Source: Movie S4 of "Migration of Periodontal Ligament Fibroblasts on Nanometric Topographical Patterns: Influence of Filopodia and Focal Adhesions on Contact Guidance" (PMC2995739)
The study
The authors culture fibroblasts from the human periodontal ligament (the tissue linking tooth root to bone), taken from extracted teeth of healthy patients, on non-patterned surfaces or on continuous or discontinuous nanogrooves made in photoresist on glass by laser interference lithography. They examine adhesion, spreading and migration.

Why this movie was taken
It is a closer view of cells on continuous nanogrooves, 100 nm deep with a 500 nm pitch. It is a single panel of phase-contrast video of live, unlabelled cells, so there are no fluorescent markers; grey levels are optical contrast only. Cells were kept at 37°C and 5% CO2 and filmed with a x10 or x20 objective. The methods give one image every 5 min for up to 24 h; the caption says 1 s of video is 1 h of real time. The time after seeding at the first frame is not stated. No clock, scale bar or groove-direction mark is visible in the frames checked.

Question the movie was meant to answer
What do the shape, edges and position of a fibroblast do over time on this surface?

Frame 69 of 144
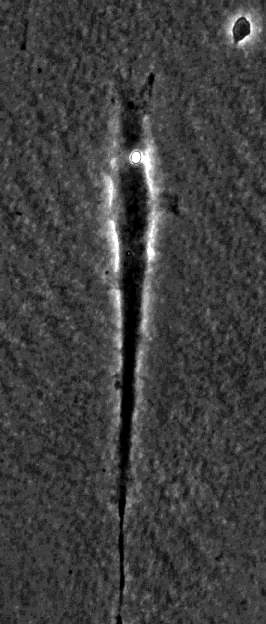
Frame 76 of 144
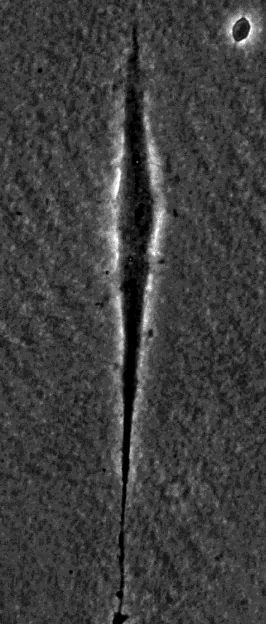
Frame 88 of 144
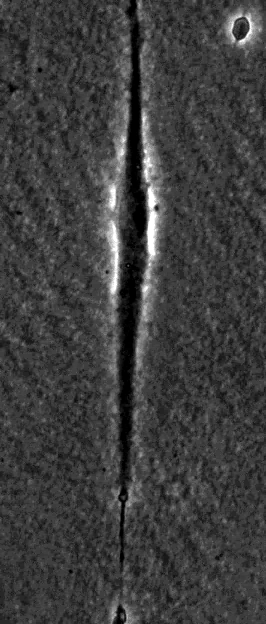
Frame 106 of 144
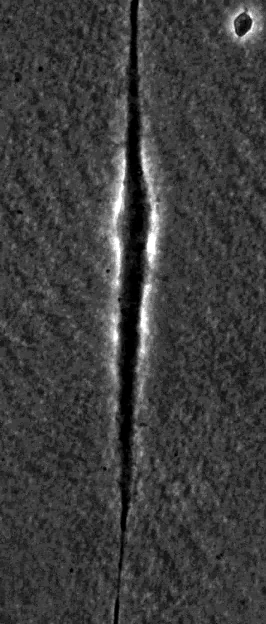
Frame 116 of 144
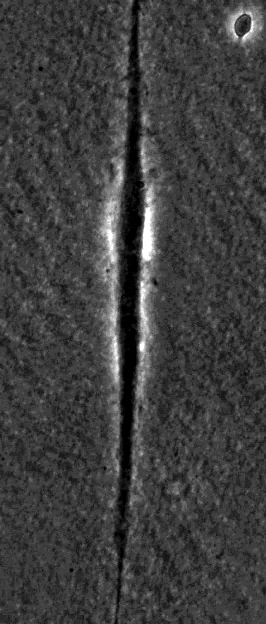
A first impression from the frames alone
Lasting switch from a repeatedly failing end to a stable single-process end, coinciding with flattening and loss of the refractile body. Seen: through frame 64 the looped end forks, collapses and regrows (withdrawn states near frames 31, 43, 57, 64). After about frames 66-74 it flattens, the halo weakens, the refractile body disappears, and one axial process forms. No comparable collapse is seen again in about 6 h, although its tip is then outside the field. Inference: the cell may have crossed from stick-slip to a stable bipolar state, for example by adhesion maturation or a drop in contractility. The lost body could be incidental, a cause, or a result of flattening. The notes describe the steps but not the change of regime.

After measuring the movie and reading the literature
One cell end steadies; the flattening reverses
In the one ligament fibroblast filmed closely on tiny grooves, one end pulled back three times and then settled into a single long process, but the flattening that went with it reversed within about two hours, the other end kept moving, and the bright body it lost may simply be debris it was carrying.

What cannot be settled comes first: the upper tip leaves the field by about frame 84, no wider view of this cell exists among the movies, and no reliable automatic track was obtained. A lasting drop in withdrawal rate is therefore untested, in a sample of one cell.

The parts of the observation are largely real. Three of four listed withdrawals of the upper end are present (30->31, 41->42, 63->64); the fourth, near frame 57, is two branches merging. From about frame 72 one axial process grows out of the field, and no later withdrawal is seen. The bright body goes between frames 70 and 71. The halo falls from about 28 to 12 units between frames 57 and 81, while background texture and a bystander cell do not follow.

The joined-up reading is weaker. The halo recovers to about 21 by frame 89, so most of the flattening passes, although the old plateau is not regained and body width stays 2-3 px greater. The lower end is still pulled back at 78-82; it had been ragged before the change as well. 'Stable bipolar' is not shown. The upper tip is observable for only some 20 frames after its last withdrawal, against earlier gaps of 11 and 22.

Movie S2, on the same surface, gives a mixed answer. Of seven cells checked, three shorten or round up after being elongated, three stay elongated and one is mixed. Long shapes can thus be kept or lost; neither a universal switch nor universal alternation is supported. Two S2 cells carry a bright particle and both elongate without losing it; one was seen to pick it up from the substrate. Fixed cells in Fig 5 carry particles too. By inference the S4 body is carried debris and its loss incidental, but its identity was not tested.

The paper states that one filopodium eventually dominates and that the ends compete in a tug-of-war; Fig 7B shows this cell before and after, without comment on the body. Fig 8 shows adhesions along end protrusions in fixed cells, which cannot say what changed here. Spontaneous transitions between oscillating and steady states are described for cells on one-dimensional lanes, and persistence of aligned protrusions is linked to adhesion lifetime. What remains new is one uncounted example on nanogrooves.

Verdict: a real sequence, partly mis-described, best explained by known behaviour. Mechanism is untested.

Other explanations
(1) A lasting transition of this cell to a steadier elongated state: about 20%. For: no upper withdrawal seen for about 6 h; raised width; 3 of 7 S2 cells remain long. Against: lower end active, halo mostly rebounds, 3 of 7 S2 cells revert. Adhesion maturation or lower contractility as its cause is untested.
(2) Apparent stability only because the tip left the field: about 35% as the sole reason no withdrawal is seen (overlaps with the best explanation). For: 20 visible frames against gaps of 11 and 22. Against: forking had stopped in view; the shaft spans the top of the field for about 60 frames, which excludes very large retractions.
(3) Focus, gain or drift artefact: under 5%.
(4) Loss of the body causes the flattening: under 5%. The halo falls from about frame 62, before the loss at 70->71; 2 of 2 S2 cells elongate with the body retained. The reverse, flattening shedding the body, is not excluded in this cell.
(5) Identity of the body as bleb or dying-cell fragment rather than debris: not excluded.

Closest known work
Nearest: PMC11062138 (review, passages opened). Cells on one-dimensional lanes show spread-oscillatory, spread-steady, moving-oscillatory and moving-steady states with spontaneous transitions (citing Amiri 2023, Hennig 2020; those not opened). Same: oscillating ends becoming steady without stimulus. Differs: MDA-MB-231 cells on fibronectin lanes with large statistics. Left as new: only one uncounted example on nanogrooves.
PMC2995739 (source, opened): same cell, one process dominating, tug-of-war; no rate or halo measurement.
PMC5662575 (passages opened): protrusions along fibres persist with longer-lived adhesions; HT-1080 on fibres, paxillin imaged.
PMC10881163 (abstract in search only): fibroblasts make irregular, abrupt retractions of a narrow trailing edge.

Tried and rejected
Automatic tip tracking: jumped between fragments, dropped. Automatic S2 cell lengths: noisy, not used for counts. Template search for the S4 cell in S1-S3 including rotations and flips: best correlation 0.60, only spindle resemblance. Focus and gain artefact: rejected. 'Frame 57 collapse': a branch merger. My earlier wording that the lower end was 'formerly steadier': withdrawn after viewing it before frame 69. Reading that S2 cells generally alternate: narrowed to 3 of 7.

